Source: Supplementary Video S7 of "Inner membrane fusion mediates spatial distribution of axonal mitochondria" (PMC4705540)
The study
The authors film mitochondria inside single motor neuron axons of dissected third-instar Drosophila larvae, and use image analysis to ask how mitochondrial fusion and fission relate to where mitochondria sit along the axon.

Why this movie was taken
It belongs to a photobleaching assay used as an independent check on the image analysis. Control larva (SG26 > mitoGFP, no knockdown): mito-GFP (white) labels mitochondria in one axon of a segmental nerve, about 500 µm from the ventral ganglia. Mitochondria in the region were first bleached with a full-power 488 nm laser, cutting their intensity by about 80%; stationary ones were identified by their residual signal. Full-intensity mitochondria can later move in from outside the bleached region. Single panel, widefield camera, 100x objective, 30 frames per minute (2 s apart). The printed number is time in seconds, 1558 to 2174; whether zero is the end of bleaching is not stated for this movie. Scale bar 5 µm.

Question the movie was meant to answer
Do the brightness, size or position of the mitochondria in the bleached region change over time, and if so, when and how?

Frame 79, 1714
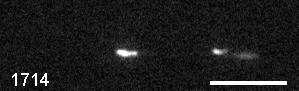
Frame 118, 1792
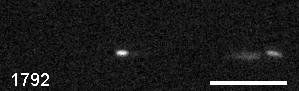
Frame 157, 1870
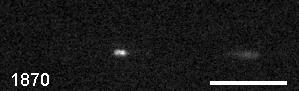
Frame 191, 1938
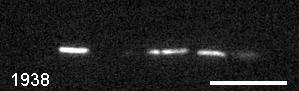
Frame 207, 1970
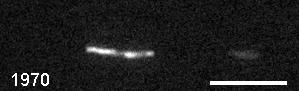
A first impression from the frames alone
Long side-by-side overlap fails to fuse, whereas end-to-end contact is followed by fusion within seconds. The spot where the compact mitochondrion parks for about 170 s lies within one end of the footprint later filled by the fused body. So it probably lay over or alongside the trace, not merely beyond its tip, and no recovery followed. After it moved to the opposite end it sat tip to tip by 1938 to 1944 s, and GFP spread by 1950 s. Contact time was therefore not limiting. Contact geometry, or a fusion-competent site at one tip, may be. This is one event, so the cause is a guess.

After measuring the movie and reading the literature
The parked mitochondrion touched the tip, not side
In one movie of one fly axon, a bright mitochondrion sat for about three minutes next to a bleached one without detectable mixing, but it appears to have lain at the bleached one's end rather than alongside it; the apparent overlap arises because the merged body later grew longer into that spot.

Two tests the claim needs cannot be run: depth is invisible in this widefield movie, and the bleached mitochondrion's near end cannot be seen beneath a parked body some twenty times brighter. There is one fusion here and one in the only other bleached movie, so no rate by contact geometry can be given.

A photobleached mitochondrion stays dim until it fuses with a bright one. The first reader saw a compact bright mitochondrion wait about 170 s in a place later covered by the fused body, and concluded that it lay alongside without fusing, while tip contact at the other end fused in seconds.

The wait and the fusion are seen (1 of 1 event). The compact body parks in frames 97-183 and the exposed part of its neighbour does not lastingly brighten. It moves to the other end, and between 1948 and 1950 s GFP floods the bleached mitochondrion with total signal nearly constant.

The side-by-side part is not supported. Before the park the bleached mitochondrion began at pixel 127.4 +/- 0.3; the parked body ended at 125-127. The far end stayed at 152-154 through the park. In the first fused frame the body began at 121.6, and only over the next 16 s did it extend to 112.8, into the old parking place. Its length, 35 px, is the sum of its parents, 25 and 11. Projecting this longer body backwards made the overlap. Against this, the near end read 121.3 +/- 1.7 just before fusion, so a few pixels of late overlap remain possible.

Both contacts therefore look end-to-end, and the geometric contrast disappears. A special right tip is doubtful: a small bright mitochondrion abutted, then overlapped, that end in frames 52-68 without fusing, so 1 of 2 visits fused. Another mitochondrion arrived as fusion began here, but not in Video S6. The cause is untested; chance suffices.

Video S6 shows 40 s of full overlap with little change, and a fusion after about 22 s of end-to-end apposition. Its bleached mitochondrion did creep from 6.4 to 7.8 to 8.3, against about 22 after fusion, so overlap without any transfer is not proven there.

The source paper shows this event in Fig. S6B, and apparently Fig. S5, as ordinary fusion, and says overlaps can be very long. The nearest opened paper, PMC3486901, already infers tip-to-tip and tip-to-side fusion as dominant. What is left is one timed example of apposition without prompt fusion.

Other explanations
(Not mutually exclusive.)
1. True side-by-side overlap during most of the park (first reader), about 0.1. For: footprint overlap after fusion; late left end at 121.3. Against: pre-park ends, post-fusion elongation.
2. Partial overlap of a few px late in the park, about 0.25. For: 121.3 +/- 1.7 left end. Against: right end stable.
3. A fusion-competent right tip, about 0.1. Against: a small bright mitochondrion abutted that end in frames 52-57 (left edge 152.5-154.4) and overlapped it by about 9 px in frames 64-68, and the trace stayed dim. So right-end visits: 1 fusion in 2. Identity through the crossings of frames 70-85 is uncertain, though the authors track it as the same one.
4. Fusion promoted by an arriving mitochondrion, about 0.15. For: a long retrograde one closes a roughly 10 px gap in the interval 196-197; the paper says recovery always coincided with passing mitochondria. Against: in S6 transfer starts at frame 144 with the next arrival still separate. 1 of 2 events.
5. Parked body at another depth, never in contact, about 0.3. Widefield cannot exclude it.

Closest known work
Nearest: PMC3486901 (opened, passages): infers from network structure that tip-to-tip and tip-to-side are the dominant fusion types; same idea that geometry matters, different cells, still networks, no contact times.
PMC4705540 (source, opened): same event shown as plain fusion.
PMC3981180 (opened, passages): contiguous mitochondria can couple without matrix exchange; different cells and probe.
PMC3359327 (opened, passages): fusion needs contact; no tip/side comparison in passages read.
PMC10052876 (opened, passages): SLC25A46 foci at tips and at virtually all fusion/fission sites, cultured cells.
PMC4929004 (search abstract only): docking stage before outer-membrane fusion, isolated yeast mitochondria.
PMC2771091 (not available, untested).
Left as new: at most one timed example of apposition for about 172 s without detectable transfer in an axon; no new rule.

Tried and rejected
Drift: about 1.5 px at most. Duplicate frames: none. Lasting hidden transfer in the park: free trace not raised. Shoulder test of the parked compact: signal continues to the right only, but the test is blind beneath the bright core. Vertical offset as a side-by-side test: compact y about 52.4-52.7, free trace 53.1-54.6, but the trace itself slopes (51.6 left, 53.1 right before the park), so uninformative. GFP from the passing long mitochondrion: the compact's own GFP and length suffice, but a share from the passer is not excluded. Right bleached mitochondrion of S7: overlapped repeatedly and mostly fell, 23 to 14; one single-frame value of 18.5 at the end is not interpretable. S1, S2, S5: unbleached.

